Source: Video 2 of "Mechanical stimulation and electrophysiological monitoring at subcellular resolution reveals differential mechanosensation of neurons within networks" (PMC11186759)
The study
The authors combine atomic force microscopy (AFM) with electrode-array recording and fluorescence imaging to measure the mechanics of cultured rat cortical neurons, press on single neurons and follow their activity.

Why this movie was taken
AFM was also mounted on a confocal microscope, with neurons on glass coverslips, to follow calcium signal and cell shape during pressing. The neuron (embryonic Wistar rat cortex) expresses the calcium sensor GCaMP6s (green, brighter when calcium rises). A 5 µm silica bead glued to an AFM cantilever is lowered onto the soma at 10 µm/s to about 200 nN (about 5 kPa), then retracted at once at the same speed. In this set of experiments glutamate receptor blockers (DNQX, D-AP5) were used to suppress spontaneous activity. Single panel; the grey background and its dark area are not explained. The printed clock runs from 0 to 137.36 s; the time of pressing is not stated. Scale bar 20 µm.

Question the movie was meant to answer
What, if anything, happens to the GCaMP6s signal and the shape of the neuron around a brief press on its soma, when and where?

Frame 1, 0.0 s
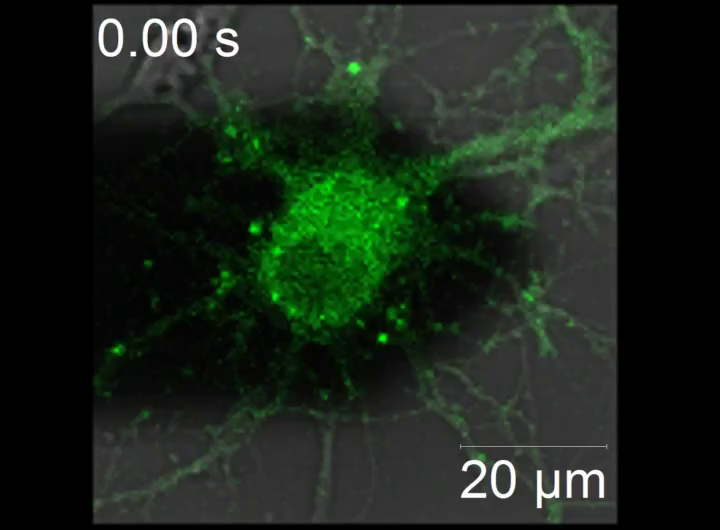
A cortical neuron sits at rest within a mesh of neurites, its soma about 20 µm across and tapering into one thick process, probably a major dendrite, with finer neurites around it. GCaMP6s fills the cytosol; a dimmer oval within the soma is probably the nucleus, from which this sensor is usually largely excluded.

Neurons hold cytosolic calcium near 100 nM, thousands of times below the outside level, using membrane pumps, exchangers and uptake into the endoplasmic reticulum. Calcium enters through voltage-gated channels during spikes, and could also enter through stretch-activated channels or membrane tears, or leave internal stores. With DNQX and D-AP5 blocking AMPA/kainate and NMDA receptors, synaptic drive is suppressed, so a rise following the press would more likely start in the pressed cell. The bead will test whether brief compression of membrane, cortex and nucleus triggers such a rise, and whether the soma regains its form.

For now the soma is rounded and its sensor signal moderate, without a hot spot spreading through it. This fits a resting cell, but one frame cannot separate calcium level from sensor amount and cell thickness. The bright puncta in and around it may be sensor aggregates, vesicles or neurite swellings. The dark area is probably the cantilever's shadow in transmitted light, so it says nothing about calcium.

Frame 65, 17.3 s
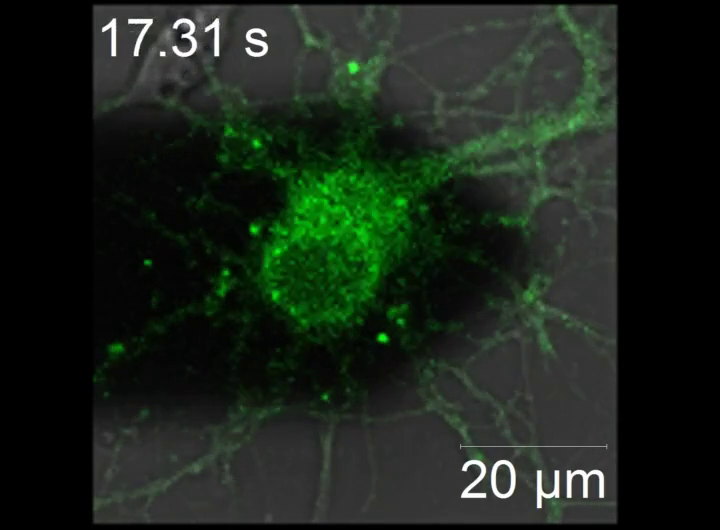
The neuron stays at rest, with no sign yet of a response to the bead. GCaMP6s flickers in grain over the soma but does not rise steadily there or spread into the thick dendrite, and the surrounding neurites keep their places. If anything the soma's signal sinks by about 4%, which mild bleaching or a last settling of calcium could explain. This quiet baseline is what suppressed synaptic drive should give, with pumps and exchangers balancing a small calcium leak. Single spikes give small GCaMP6s signals that could be lost in this noise or between frames, but a strong burst or large influx, which typically takes seconds to clear, should have shown.

The soma keeps its form. The dim oval holds steady contrast against its rim, within frame-to-frame noise, which supports its reading as a sensor-poor nucleus and gives no sign of a change in nuclear calcium or shape. Nothing here shows that the bead has pressed the cell. The lasting bright puncta are probably not calcium events but aggregates, vesicles or swellings.

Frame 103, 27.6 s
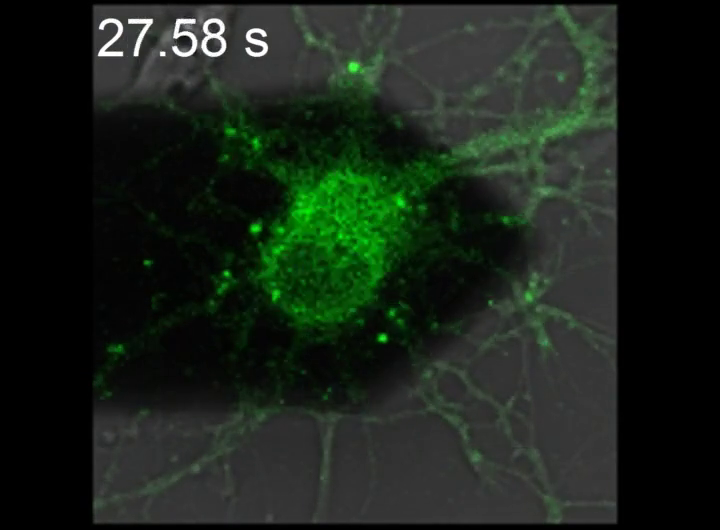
The neuron holds its resting calcium balance through this interval, but the bead is now on its way down. GCaMP6s over the soma varies only in grain, and neither the thick dendrite nor the neighbouring neurites brighten in sequence, as they would if a large influx were spreading. With glutamate receptors blocked, little spontaneous drive is left to disturb this balance.

What changes is the dark area: from about 24 s its edge beside the neuron becomes steadily sharper and more angular. This supports its reading as the cantilever's shadow, and the likeliest cause is the cantilever dropping toward the focal plane. At 10 µm/s the 3.5 s so far would be a descent of about 35 µm, so the approach spans many frames, while the contact itself should be brief.

The soma still keeps its outline and its sensor-poor nucleus, with no dent, so contact is not shown. The slow approach alone has not raised calcium: no visible rise has begun in the soma or its processes.

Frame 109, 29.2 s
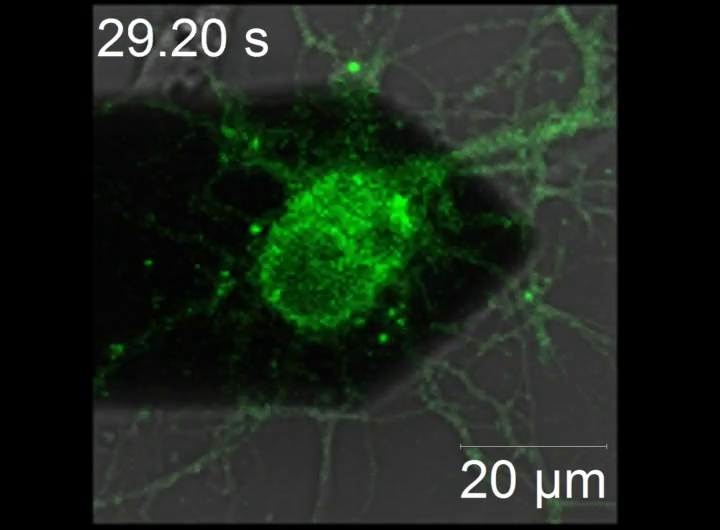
The bead has probably just reached the soma, and the cell body yields to it over two frame steps. At 28.9 s sensor-filled cytoplasm first spreads faintly past the flank next to the thick dendrite. By 29.2 s the soma bulges further outward there, its margin sharpens, a bright patch appears at that edge, and the cytoplasm beside the nucleus begins to darken where the bead is sinking in. The cantilever's outline is also close to its sharpest. Cytoplasm can lose little water in so short a time, so a compressed soma should spread sideways, pushing sensor-rich cytoplasm around the stiffer nucleus, which stays dim and roughly oval.

The patch sits at an existing punctum and may be displaced cytoplasm gathered around it; early local calcium entry, through stretch-activated channels or a strained membrane, is also possible. The rest of the soma brightens only modestly, by roughly a tenth to a fifth, and began to do so slightly before the deformation while the neurites stayed level. No signal travels along the dendrite or into the surrounding neurites, so a cell-wide calcium rise is not yet shown.

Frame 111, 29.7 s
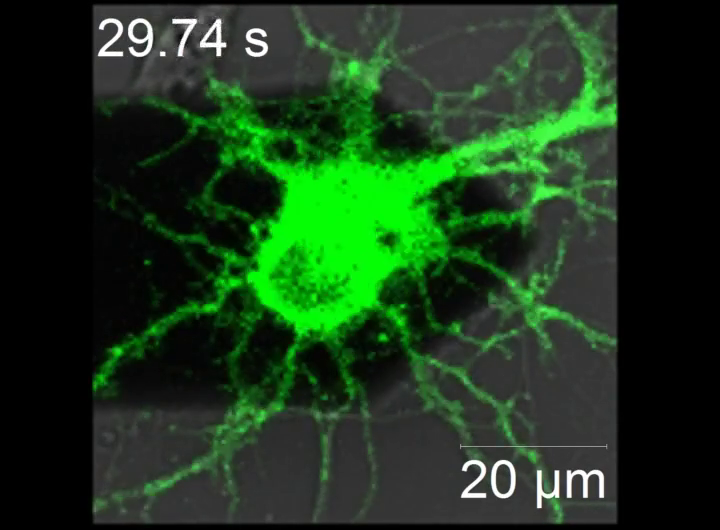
The pressed neuron now fires a cell-wide calcium rise, at the deepest point of the press. At 29.5 s, when the cantilever's shadow is sharpest, a dark pit about 4 µm wide, fitting a 5 µm bead, opens fully in the cytoplasm beside the nucleus, while GCaMP6s in the neurites is still at baseline. By 29.7 s the sensor saturates the soma and lights the thick dendrite and finer processes, which were already there but too dim to see.

The rise is so quick that it seems to be caught part-way through the scan: the rows presumably scanned first are still dim, and the rest are already bright. If the rows were scanned in that order, nearly the whole signal rose in roughly a tenth of a second. Buffered calcium diffuses only a few micrometres in that time, so reaching processes tens of micrometres away suggests that the press depolarised the membrane and spikes opened voltage-gated calcium channels throughout the cell. Stretch-activated channels or a small membrane tear could have triggered this; the movie cannot tell which.

The nucleus also more than triples its signal in the same step. That fits hippocampal neurons, where calcium crosses the nuclear envelope without detectable delay [PMC1950097]; its lower brightness mainly reflects less sensor. The earlier bright patch lies on the pit's rim, favouring displaced cytoplasm over local entry. The pit looks smaller now, perhaps as the bead begins to withdraw, though saturation could hide its edges.

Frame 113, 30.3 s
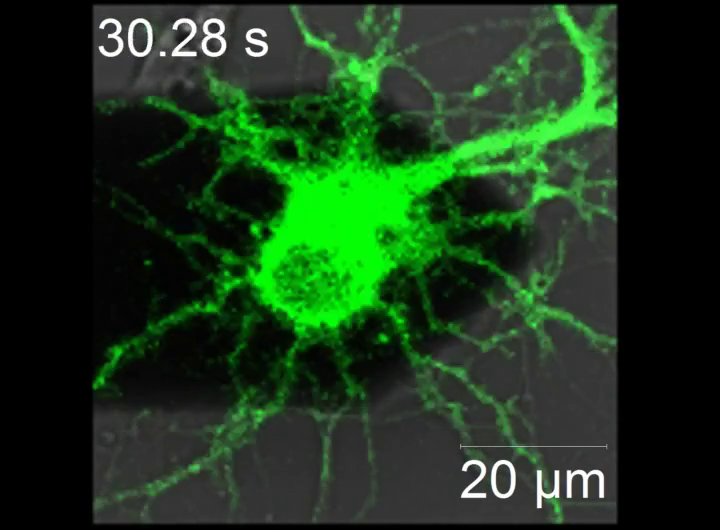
The neuron holds its calcium high for at least half a second after the rise began, while its finest processes already start to recover. GCaMP6s stays saturated in most of the soma, so further rise or early fall there would be hidden. The thick dendrite stays bright. Its far branches near the fork gain signal from 29.7 to 30.0 s, but so do all other structures in the first-scanned rows, while equally distant processes elsewhere in the field were already at full brightness at 29.7 s. This gain is therefore better explained by scan timing than by calcium spreading outward along the dendrite; the whole arbor rose nearly together.

By 30.3 s, many thin processes and the soma's bulging flank have dimmed. Thin processes have much membrane per volume, so pumps and exchangers can clear them sooner, although this slow sensor would lag behind. The cantilever's shadow softens through these frames, so the bead is withdrawing and has probably left the cell. Relaxation of the soma could shift some parts out of focus.

A pit about 2 µm wide nevertheless persists, which suggests partial recoil of a viscoelastic cell body. The nucleus keeps its oval form and stays dimmer than the cytoplasm. No large loss of sensor is apparent, which argues against gross rupture but not a small, resealing tear.

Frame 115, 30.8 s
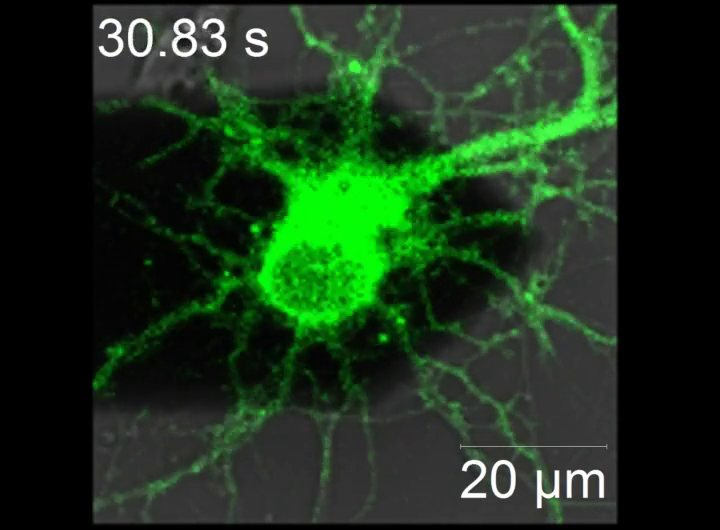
The neuron has begun to clear its calcium, with thin processes leading and the soma lagging. GCaMP6s falls step by step in the fine neurites on all sides, to roughly half of their rise by 30.8 s, and the base of the thick dendrite drops out of saturation while most of the soma stays saturated. Thin processes have more membrane per volume for pumps and exchangers. This is early for such a slow sensor, so refocusing after the press may contribute, but several bright puncta stay bright as neighbouring neurites fade, favouring a calcium fall and supporting their reading as calcium-insensitive aggregates.

The nucleus is dim over a larger part of its oval than at 29.7 s, extending toward the pit side. This reaches no further than its resting outline, so overlying and bordering cytoplasm that is leaving saturation is probably unmasking it; a spring-back from compression is not needed. The pit has become an open notch in the soma's edge as the bulged flank dims. The cantilever's shadow keeps softening, so the dent now remains without the bead's load: the cell body has not regained its resting outline.

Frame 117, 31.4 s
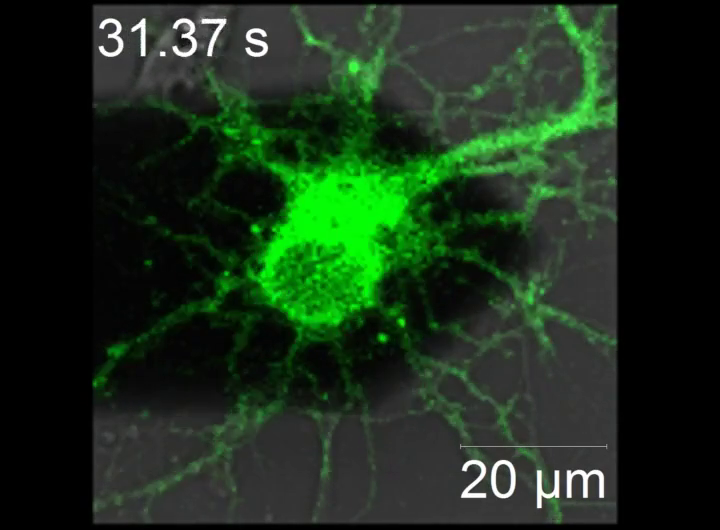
The neuron keeps clearing its calcium, and the fall now reaches the soma. GCaMP6s drops out of saturation along the soma's margins and in the thin cytoplasmic rim around the nucleus, which looks narrower at 31.1 s and patchy by 31.4 s. The thicker cytoplasm between nucleus and dendrite stays mostly saturated. The thick dendrite, especially its base, and the fine neurites dim further. This order fits faster extrusion where membrane is plentiful relative to volume, though thin regions also leave saturation first simply because they hold less sensor. A steady fall within about two seconds of the rise suggests that calcium entry has largely stopped, arguing against a large, lasting membrane leak.

The nucleus falls almost in step with its rim over this interval, so there is no clear nuclear delay yet; saturation of parts of the rim and light from cytoplasm above and below limit this comparison. The nucleus keeps the outline it had at rest, and the notch persists, so the soma's shape is recovering more slowly than its calcium.

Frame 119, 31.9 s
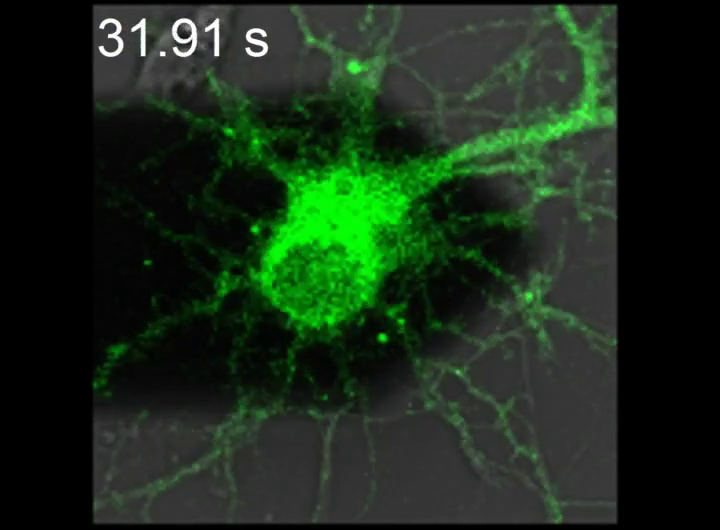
The neuron keeps lowering its calcium, and the fall now reaches the thick cytoplasm between nucleus and dendrite. GCaMP6s there is still saturated in its core at 31.6 s, then breaks into grain by 31.9 s, while the thick dendrite and fine neurites dim further. Pumps, exchangers and uptake into stores are probably outpacing any remaining entry. Puncta beside the soma and on a neighbouring neurite stay bright as the shafts fade, again fitting calcium-insensitive aggregates.

The nuclear region also darkens, but its excess signal falls by only about an eighth while that of its thin rim falls by about a fifth. Nuclear calcium may therefore be clearing a little more slowly, as it could if calcium must leave the nucleus before membrane pumps can remove it, though two frames are too few to be sure.

Small round dim spots now show in the cytoplasm near the dendrite, probably organelles that exclude the sensor. They lie where similar spots can be found in the resting soma, so saturation had probably hidden them. The nucleus keeps its resting outline. The notch is less distinct, but the bright edge that defined it is fading, so true refilling is not shown.

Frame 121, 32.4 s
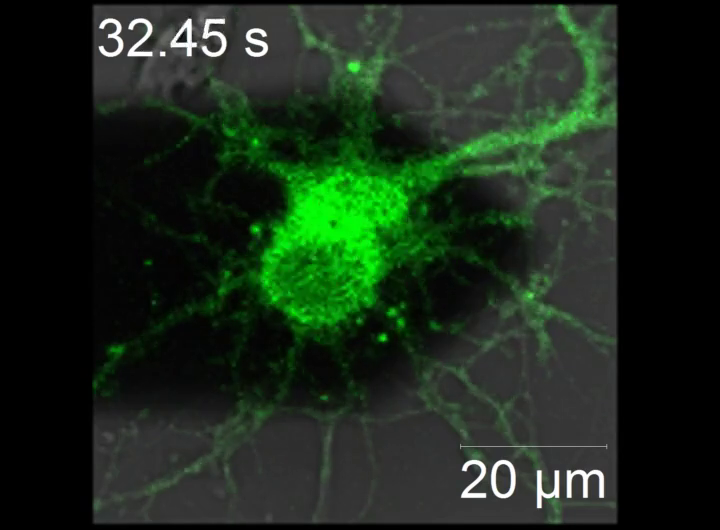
The neuron keeps clearing calcium, now gradually, with the last saturated GCaMP6s retreating into the thickest cytoplasm beside the nucleus. By 32.4 s the rim around the nucleus and the lobe toward the dendrite have both turned grainy, and the base of the thick dendrite and the fine neurites are dimmer still. Continued decline without a second rise suggests that firing and calcium entry have not resumed. The slow unbinding of calcium from GCaMP6s probably stretches this tail, so real calcium may be falling faster than the signal.

The nucleus and its rim fall by similar proportions here, so the modest nuclear lag neither grows nor shrinks clearly.

Puncta beside the soma stay bright, but small bright spots on the neighbouring neurites fade with their shafts. Those are more likely calcium-responsive swellings, so my aggregate reading does not fit all puncta.

The soma still has a concave flank between nucleus and dendritic lobe, where the bead pressed, so its resting outline has not visibly returned.

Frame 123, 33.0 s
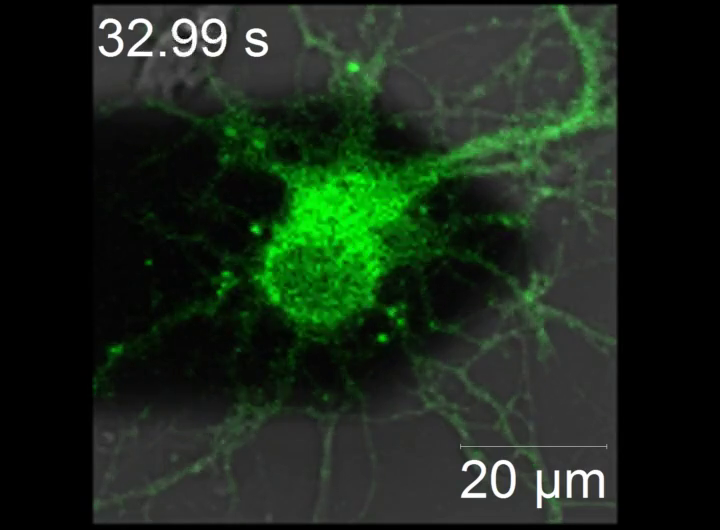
The neuron continues to clear calcium, and even its thickest cytoplasm is now coming within the sensor's range. The last large saturated GCaMP6s patch, between nucleus and dendritic lobe, breaks up at 32.7 s and is mostly grain by 33.0 s, while the thick dendrite dims only slightly. About 3.3 s after the rise, no second rise has appeared, so the cell seems to be restoring its balance without renewed firing or a lasting large leak. The nucleus falls by a smaller fraction than its rim, which again suggests that nuclear calcium clears slightly later.

At the dendrite side, the lobe passes into the thick dendrite with about the same relative brightness it had at rest, at both 32.7 and 33.0 s; its seemingly different shape in single frames follows the grain rather than a sudden reshaping. The deformation that remains is local. The flank beside the nucleus, where the pit opened, is still concave and dim for its surroundings, so the recovery of shape is incomplete exactly where the bead pressed. With the load gone, slow viscoelastic return of cortex and cytoplasm is the likeliest cause.

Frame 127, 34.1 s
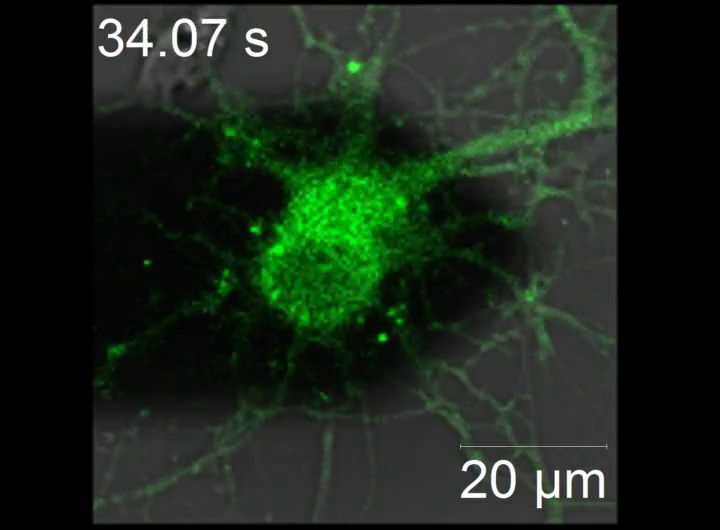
The neuron is in the late, slow part of its calcium recovery, with the soma still catching up with its processes. GCaMP6s in the lobe between nucleus and dendrite, the last saturated region, thins out from 33.3 s and is grainy throughout by 34.1 s. The thick dendrite dims further, while the fine neurites change little beyond their frame-to-frame flicker. Those thin processes are probably near their resting level, whereas the soma has less membrane per volume through which to extrude calcium. Slow sensor unbinding may add to its tail.

The nucleus remains further above its resting level than the cytoplasm, by about 60% against 50%, so the oval is harder to make out than at rest. Light from cytoplasm above and below cannot easily cause this, because that light should fall with the cytoplasm.

The lobe now has its resting taper into the dendrite. The flank beside the nucleus remains concave and holds only about 70% of its resting brightness relative to the lobe, so the dent is still clear, although faster calcium clearance in that thin edge could exaggerate it.

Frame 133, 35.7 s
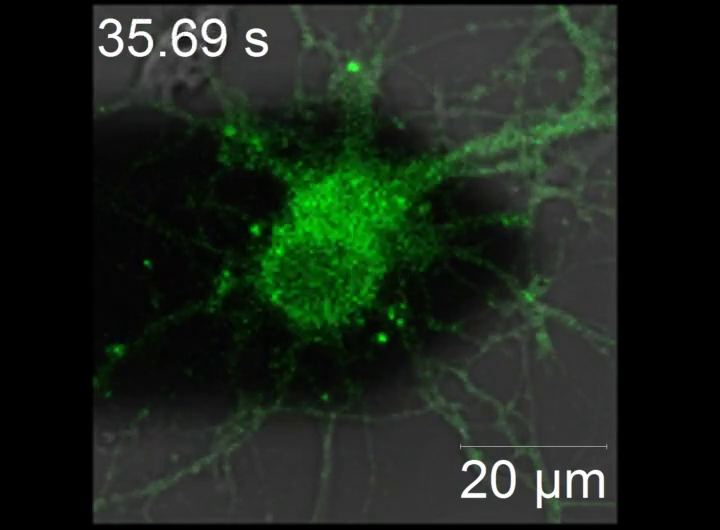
The neuron is in the slow tail of its calcium recovery, and the soma loses signal only a little at each step. GCaMP6s in the lobe between nucleus and dendrite goes from bright grain at 34.1 s to a more even, moderate level by 35.7 s, about a quarter above where it must return. The thick dendrite comes close to its resting level, and the fine neurites show no trend beyond flicker. About six seconds after the rise, with no second one, renewed strong firing or a lasting large leak looks unlikely. Extrusion is probably slow now because pumps and exchangers work less hard as calcium nears rest, and sensor unbinding adds delay.

The nucleus stays less distinct from its rim than it was before the press, because it keeps proportionally more excess signal than the cytoplasm. Its calcium is therefore probably clearing somewhat later. In hippocampal neurons the nuclear envelope does not measurably slow calcium [PMC1950097], so the greater distance from membrane pumps may matter more than the pores.

The soma keeps its tapered lobe and a concave, dim flank at the pressed site. That flank has gained only slightly on its surroundings, so shape recovers far more slowly than calcium.

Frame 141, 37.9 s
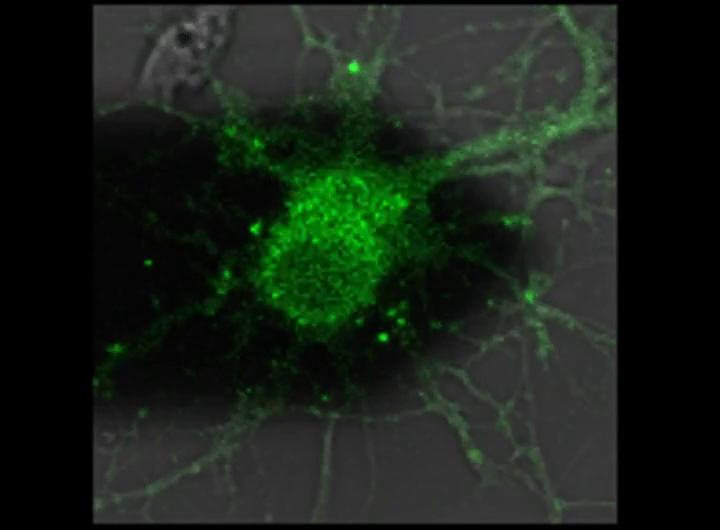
The neuron is close to its resting calcium about eight seconds after the rise. GCaMP6s in the soma still drifts down by about a tenth over these two seconds, which removes more than half of its remaining excess, while the thick dendrite and fine neurites have little left to lose. Near rest, pumps and exchangers have only a small excess to remove. No second rise appears in the soma or the surrounding neurites, so the cell shows no sign of renewed strong firing; single spikes could still be missed.

The nucleus is becoming clearer against its rim again but has not caught up: it stands nearly a fifth above its later level of balance, against about a tenth for the cytoplasm. This supports a short nuclear lag. The lobe keeps its taper, and the flank at the pressed site stays dim at about three quarters of its resting share of signal, so recovery of shape is incomplete there. The swelling on a neighbouring neurite that stands out at 37.9 s was already there, partly hidden by the scale label, so it is not a calcium event.

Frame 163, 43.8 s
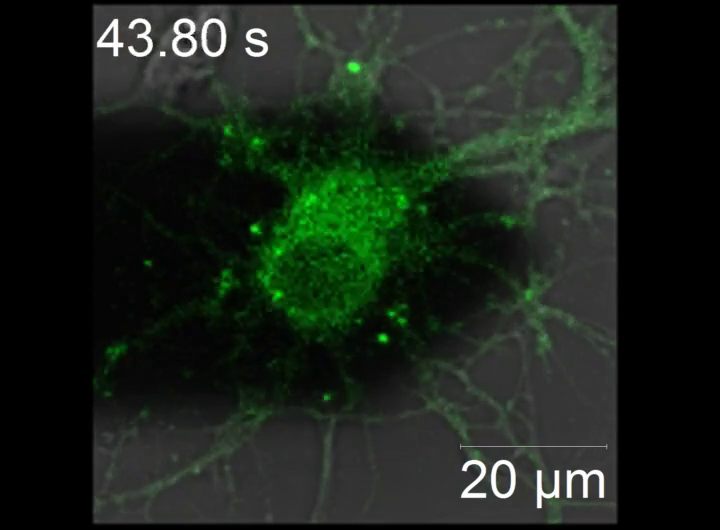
The neuron reaches a steady calcium level during this interval, about 14 seconds after its rise began. GCaMP6s in the soma's cytoplasm loses its last excess by about 40–41 s, then stays flat, while the thick dendrite and fine neurites show little beyond flicker. The plateau lies several per cent below the level just before the press. Mild bleaching, a small focus change or slightly lower resting calcium could each explain this. With no second rise in the cell or its neurites, the press appears to have set off one transient rather than lasting strong activity or a continuing large leak.

The nucleus regains its resting contrast against the rim: its excess disappears a second or two after that of the cytoplasm. So the nuclear lag is real but short.

The soma keeps its tapered lobe. The flank at the pressed site remains dim, yet it slowly brightens relative to the rest of the soma, to about four fifths of its resting share. Since calcium is no longer changing in the cytoplasm, this probably shows cytoplasm refilling the dent. The puncta beside the soma remain bright, still fitting calcium-insensitive aggregates.

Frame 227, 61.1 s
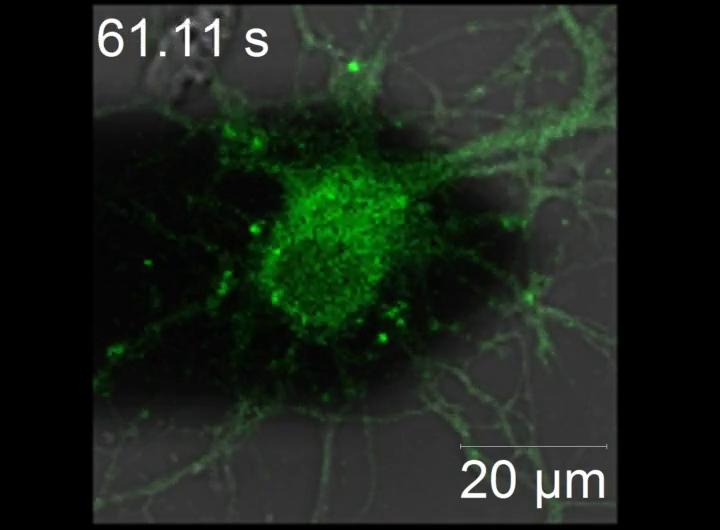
The neuron holds a steady calcium level through this interval, which ends about 31 seconds after its rise began, but its cell body is still regaining its shape. GCaMP6s in most of the soma, the thick dendrite and the fine neurites varies only in grain, so pumps and exchangers are probably just matching the resting leak again. A second large transient should have lasted long enough to be seen, though single spikes could be missed. The soma also keeps its sensor, which argues against a persistent membrane tear, since that would let calcium flood in and soluble protein leak out.

The one trend is at the pressed flank. Its signal, relative to the rest of the soma, climbs from just over four fifths to about nine tenths of its resting share, while most other parts of the soma hold theirs. Calcium is steady, so this is best explained by cytoplasm slowly refilling the dent as the cortex recoils, over a time of roughly ten seconds. That is several times slower than the calcium fall, as expected of a viscoelastic cell body.

The nucleus gains and loses contrast against its rim without a trend, so nuclear and cytoplasmic calcium are again in balance.

